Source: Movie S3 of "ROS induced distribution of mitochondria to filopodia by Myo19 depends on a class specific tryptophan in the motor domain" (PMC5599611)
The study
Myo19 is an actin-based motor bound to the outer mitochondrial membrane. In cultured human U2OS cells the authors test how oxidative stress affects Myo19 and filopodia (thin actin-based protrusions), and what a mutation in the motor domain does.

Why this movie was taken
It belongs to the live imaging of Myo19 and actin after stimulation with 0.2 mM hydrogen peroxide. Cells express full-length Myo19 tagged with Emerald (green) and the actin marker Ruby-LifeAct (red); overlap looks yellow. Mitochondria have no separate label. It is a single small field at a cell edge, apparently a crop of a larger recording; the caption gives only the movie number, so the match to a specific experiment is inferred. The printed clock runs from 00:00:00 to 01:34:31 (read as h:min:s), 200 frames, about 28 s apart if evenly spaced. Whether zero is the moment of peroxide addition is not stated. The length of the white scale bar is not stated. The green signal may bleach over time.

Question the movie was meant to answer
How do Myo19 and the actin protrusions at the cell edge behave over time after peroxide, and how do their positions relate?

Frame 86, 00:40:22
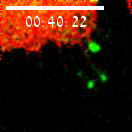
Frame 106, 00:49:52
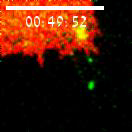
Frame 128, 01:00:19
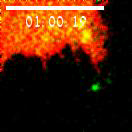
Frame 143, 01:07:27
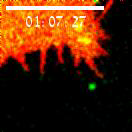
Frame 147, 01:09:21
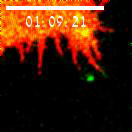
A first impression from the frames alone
A new protrusion returns to the spot where an earlier Myo19 dot had sat. Seen in frames: measured from the merged dot, the neighbouring Myo19 dot sits about one seventh of the scale bar toward the flank and slightly cell-ward at about 34-43 min (frames 74, 80, 86, 91). It then slips cell-ward, leaving a faint Myo19 tail toward its old place (frames 97-109). The weak dot that appears at about 58-60 min lies at nearly the same offset (frames 128-137), and the strong corner bundle ends there at about 01:12 (frame 154). The notes treated the second dot as having an unknown origin. Inference: the cell probably kept a thin membrane process or adhesive footprint at this spot and rebuilt actin along it. The 'waiting' Myo19 would then mark an old process end rather than a newly delivered pioneer, which changes how Myo19 preceding actin should be read.

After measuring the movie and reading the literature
A withdrawn filopodium regrows along its leftover thread
In one place at the edge of one cell, a thin protrusion seemed to withdraw but left a very faint thread stretched to its old tip, and 10 to 20 minutes later Myo19 and then actin came back along it to within about 0.3 micrometre of the same spot.

First the limits. This is one event in one cell. The tests that would fix its cause, a membrane dye and an adhesion marker, cannot be run on these movies, and Movies S1 and S2 are the same recording. Of eight sites in the field that an early external Myo19 dot had vacated, this one regained a lasting actin process, one was touched in passing, and six were not. Return to old sites is therefore not shown to be a rule.

At this site the observation holds. Two Myo19 dots sit outside the actin-rich edge of a peroxide-treated U2OS cell. Between about 43 and 50 min one slides back to the cell. The paper shows this in Fig 3b as retrograde transport, in a montage that stops at 56:33. The movie continues: a weak dot, then an actin spike, comes back. Against an independent reference dot and with an open peak search, the positions before and after agree within about 3 pixels, mostly 1-2. The match is to where the first dot sat at 34-43 min, and the spike later grows past it.

The decisive test was the interval in which the place looks empty. Averages of frames 102-124 show a faint green thread from the cell edge to the old tip, 8-19 grey levels against 0.5-2.4 in shifted controls, above all controls in 22 of 23 frames. A mirrored line is also flat. At its faintest it still ends in a small knob, with weak LifeAct along it. Bleed-through and focus are too small to explain it. At one upper-left site where a process withdrew and nothing was left at the old tip, no actin returned. Late actin near the spot is not rare by itself, 11.5 % of comparable places, so the thread carries the argument.

The simplest account is a thin process that stayed, nearly emptied, and was refilled. That it is membrane, a retraction fibre, or anchored is inference.

The reader's further claim, that the waiting Myo19 marks an old end rather than a new delivery, is half right. The site is old, but tip green rose about fourfold before bundled actin came, which suggests Myo19 arriving or returning. For this tip, Myo19 ahead of bundled actin is not evidence of a pioneer in a new filopodium.

Respreading along retraction fibres is established after mitosis, and interphase cells leave such fibres. In ten title-and-abstract searches I found no such report for Myo19 filopodia. It is a new case of a known kind, useful mainly as a caution about calling a filopodium retracted.

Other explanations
1. Complete retraction, then chance regrowth to the spot: about 7 %. For: 11.5 % local background rate of late actin within 3 px. Against: strand and knob persist in frames 102-124.
2. Process lost or severed, with an adhesive footprint or membrane remnant guiding a new one: about 6 %. For: a remnant could carry faint Myo19. Against: signal is continuous to the cell edge, with weak LifeAct; severing below resolution is not excluded.
3. Focus: the process stayed full but left the focal plane: about 5 %. For: merged dot dims about 10 % in 113-118. Against: that is far too little for a fall from 144 to 9, and the dot is seen sliding cell-ward.
4. Registration, bleed-through, compression or display artefact: about 2 %. Against: independent reference agrees; controls are flat; bleed-through at most about 12 %.

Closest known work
Nearest: PMC7614879 (opened, passages). It states, citing earlier work, that daughter cells respread along retraction fibres to reoccupy the mother's footprint. Same: protrusion follows retained fibres to old sites. Differs: mitosis, whole-cell respreading, no Myo19, no peroxide.
PMC10165398 (opened, passages): detaching interphase HeLa cells leave retraction fibres whose tips slip. Differs: no refilling of single fibres.
PMC5599584 (opened, passages): companion Myo19 kinetics and tip-tracking model; no regrowth in the passages read.
PMC9065997 (opened, passages): Myo19 moves processively in filopodia; no regrowth in the passages read.
PMC5674152, PMC4167701: abstracts only.
Left as new: one Myo19 filopodium in which Myo19 leaves, a thread remains, and Myo19 then actin return, in a protrusion the paper shows as retracting.

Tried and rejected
The first field-wide chance test was swamped by dots inside cells and its printout was cut. It was replaced by a hand-chosen list of 14 external dots or structures, not blinded. Eight had been vacated: this site (return); (520,785) (actin 1.4 px away in frames 155-170, then 10.8 px in 185-200: a passing touch); (130,11), (97,51), (529,808), (555,751), (491,854), (503,868) (no contact within 3 px). The five lower-middle sites lie by the other cell, were not tracked one by one, and may include debris. Dots E and M never left: their late-actin distances of 0-1 px reflect their own red signal, so they are not counted; the shaft to E does thicken. M is never reached by a visible shaft. Others: an upper-left dot moved in to about (140,25) on a thread that lasted to the end without full refill. A neighbouring strand in S3 is a looser possible repeat (3 px), but late actin stays 8.5-10.6 px away. Fixed-window tracking of the weak dot sometimes jumped in frames 108-136, so open searches on averages were used. A failed script and a partial error were redone. The reader's membrane and adhesion tests cannot be run on these movies. A search for 'retraction fibers' returned unrelated papers.

